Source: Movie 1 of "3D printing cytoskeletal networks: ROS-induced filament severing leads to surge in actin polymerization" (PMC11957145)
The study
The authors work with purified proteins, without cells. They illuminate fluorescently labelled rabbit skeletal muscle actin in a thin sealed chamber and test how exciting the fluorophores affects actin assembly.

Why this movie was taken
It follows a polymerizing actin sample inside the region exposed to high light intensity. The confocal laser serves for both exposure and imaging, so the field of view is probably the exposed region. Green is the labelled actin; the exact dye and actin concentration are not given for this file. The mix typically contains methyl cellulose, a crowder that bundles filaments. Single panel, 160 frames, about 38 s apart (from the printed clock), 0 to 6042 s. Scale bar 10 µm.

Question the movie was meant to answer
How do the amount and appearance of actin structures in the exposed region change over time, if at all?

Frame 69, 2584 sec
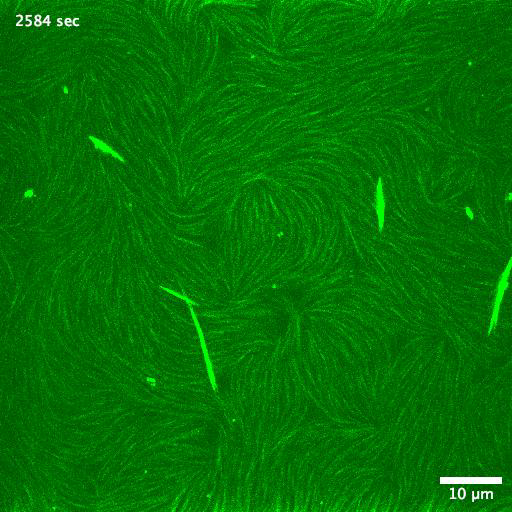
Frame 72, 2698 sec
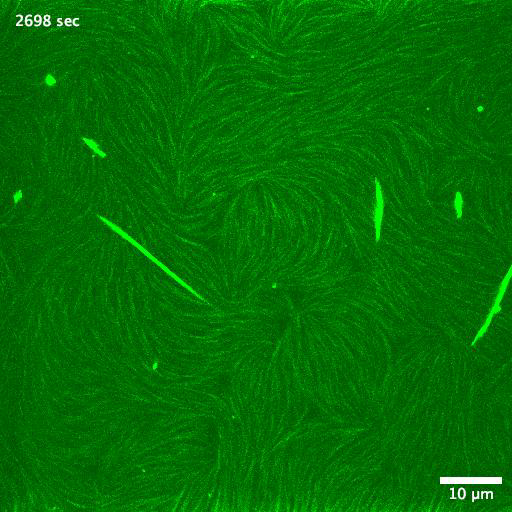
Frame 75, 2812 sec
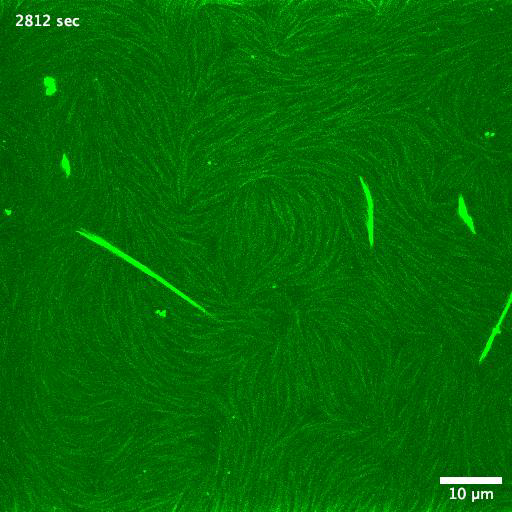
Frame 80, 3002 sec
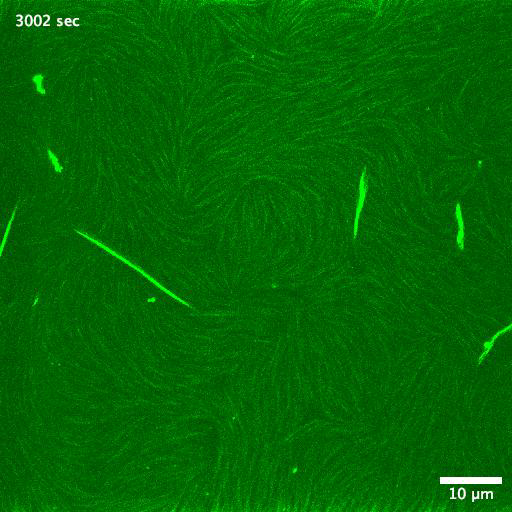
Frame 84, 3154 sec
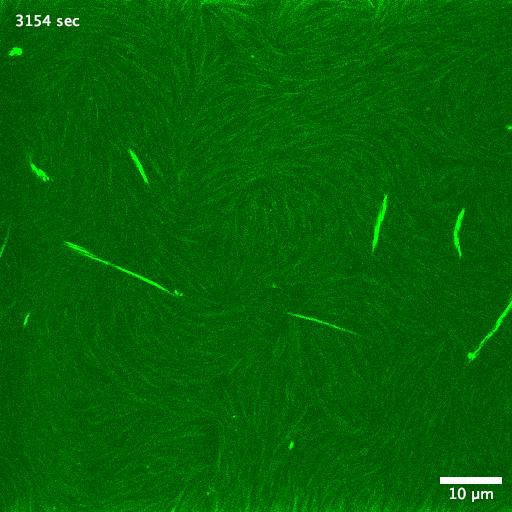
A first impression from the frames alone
The clump acts as a fiducial: bundle beyond it shrinks steadily to nothing while the notes read net growth. By eye on the close-ups, the distance from clump to inner tip falls steadily: about 8.5 µm (2584 s), 7 (2698), 6.4 (2736), 5.7 (2812), 5 (2926), 3.3 (3002), 2.3 (3078), 1 (3154) and about 0 (3268 s). That is near 0.75 µm/min, or about 4 to 5 subunits/s at about 370 subunits/µm, close to the 5.8 subunits/s end loss of ADP-actin cited in note 18. The tip itself moves inward by only a few micrometres. The shaft carrying the clump may therefore be moving into the field while the exposed tip erodes, like treadmilling driven by an illumination border. If so, bundle erosion began near 2600 s, long before the breakage at about 3690 s. The main alternative is a clump sliding along a nearly static bundle. Tilt alone should not give such a monotonic series.

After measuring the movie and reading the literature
Clump ends up at a fading bundle's tip
On one light-exposed actin bundle, the stretch between a stuck clump and the bundle's inner end shrinks from about 8 to under 1 micrometre in about 10 minutes while the bundle fades, but the movie cannot tell whether the end wore away or the clump slid along.

The test that would decide this finding has no power here: marks on the shaft are too weak to show whether the clump is fixed to it. The method locks on to the clump itself (r 0.86) but finds nothing usable on the shaft alone (r 0.1). Cause and mechanism therefore stay open.

What is seen is solid, for one clump on one bundle. The stretch from clump to inner tip falls from 8.1 µm at 2584 s to 0.65 µm at 3154 s, at 0.75 ± 0.04 µm/min. A relative brightness cut keeps the trend (0.62 µm/min). The pace is uneven: about 0.6, then 1.0 µm/min. The shaft dims about seven-fold while the clump does not, so this is not simply bleaching. Dimming is clear from about 2736 s, well before the breakage at 3690 s; that part of the reader's claim holds.

End erosion is plausible. Tip and clump first travel inward together, as on a moving shaft. One of four free bundles clearly shortens. One other border-crossing bundle shortens from 27.5 to 16.0 µm in 418 s, but it may be withdrawing, since its entry point drifts.

Much speaks against a general end loss. One free bundle lengthens slightly while losing about 30% of its signal, the long one keeps most of its length while losing over three quarters, and a third shrinks and then reads long again. On the clump bundle, from 2850 to 3154 s only the clump moves, and tip and clump stop together on contact, which looks like sliding. For another 230 s the shaft behind the clump fades evenly instead of retracting. I put erosion with the clump held at the end at 40%, sliding at 35%.

The match to ADP-actin should not be used: 5.8 subunits/s is for ADP filaments, 0.16 for ADP-Pi, and the typical mix contains ATP-gamma-S. Treadmilling is untestable, because the outer end leaves the view after frame 66.

The paper reports that bundles appear and vanish and prints this bundle at 41 and 49 min in Figure S3, attributing loss to severing; its model neglects end depolymerization, and the clump is not mentioned. A separate print in Figure S4 argues against bleaching. Objects following a retreating actin end are known with anillin. No usable clump occurs in the two other movies. What is new is one length series, a detail of a reported disassembly; second-colour speckles at the light border would decide it.

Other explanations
1. Clump slides tipward along a bundle whose end is nearly fixed (about 35%).
For: in frames 76-84 the tip is still and only the clump moves; both stop when the clump reaches the end; the clump changes sides of the shaft repeatedly; small clumps also wander free beside another bundle.
Against: nearly one-directional; tip and clump co-move in 69-76. Shaft-mark test uninformative.

2. Thinning of a tapered tip with a fixed clump (about 15%).
For: thinning without shortening on s18, and largely so on the long bundle.
Against: the half-maximum edge recedes at 0.62 µm/min, and the distal part matches the shaft in signal until frame 82.

3. Treadmilling driven by the illumination border (about 6%).
For: the shaft above the clump is about 4 µm at frame 66 and at least 11 µm at frame 83, so it grew, joined another bundle, or the clump slid.
Against: the outer end is unseen after frame 66; polarity unknown; the bump's identity before frame 69 is uncertain.

4. Tilt, focus or measurement artefact (about 4%).
Against: clump sharp throughout, trend independent of threshold. Tilt does disturb other bundles: the long one's apparent length jumps between 7 and 21 µm.

The match to ADP-actin end loss is weak: 5.8 ± 0.4 subunits/s is for ADP filaments, 0.16 for ADP-Pi; the typical mix contains slowly hydrolysed ATP-gamma-S, though the authors think most actin is still ATP-bound; and the rate nearly doubles during the series.

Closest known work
Nearest: PMC11957145 (source, opened): same movie, bundles appear then vanish under light, explained by severing. Left as new: the clump-to-tip series on one bundle and the clump outlasting the shaft.
PMC8319318 (opened, passages): with anillin, a filament follows the retreating tip of a disassembling filament at the disassembly rate. Same: an object kept at a receding actin end. Differs: needs anillin; their control without it neither bundled nor slid.
PMC3181223 (opened, passages): 5.8 subunits/s ADP and 0.16 ADP-Pi barbed-end loss. Differs: single filaments in flow; no effect of exposure time or label fraction on depolymerization.
PMC4364982 (opened, passages): depletion bundles form spindles and disassemble. Differs: by removing the bundling agent.
PMC10949937 (search listing only): cofilin on fascin bundles.

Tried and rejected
Shaft-mark correlation: a first version gave a weak peak (r about 0.19 ± 0.13); repeated with the clump as positive control and a bootstrap, it has no power on the shaft alone. Bend of the border-crossing bundle as a material mark: its place jumps 3-11 µm from the border. Free-bundle length as an erosion control: mixed, and limited by tilt and dimness. Automatic border labelling failed on the edge band, replaced by tracing one bundle. Segmentation picked a wrong object or point in frames 89 and 92-94, which are excluded from fits. Media-4: no usable clump, and a scan seam crosses the field.

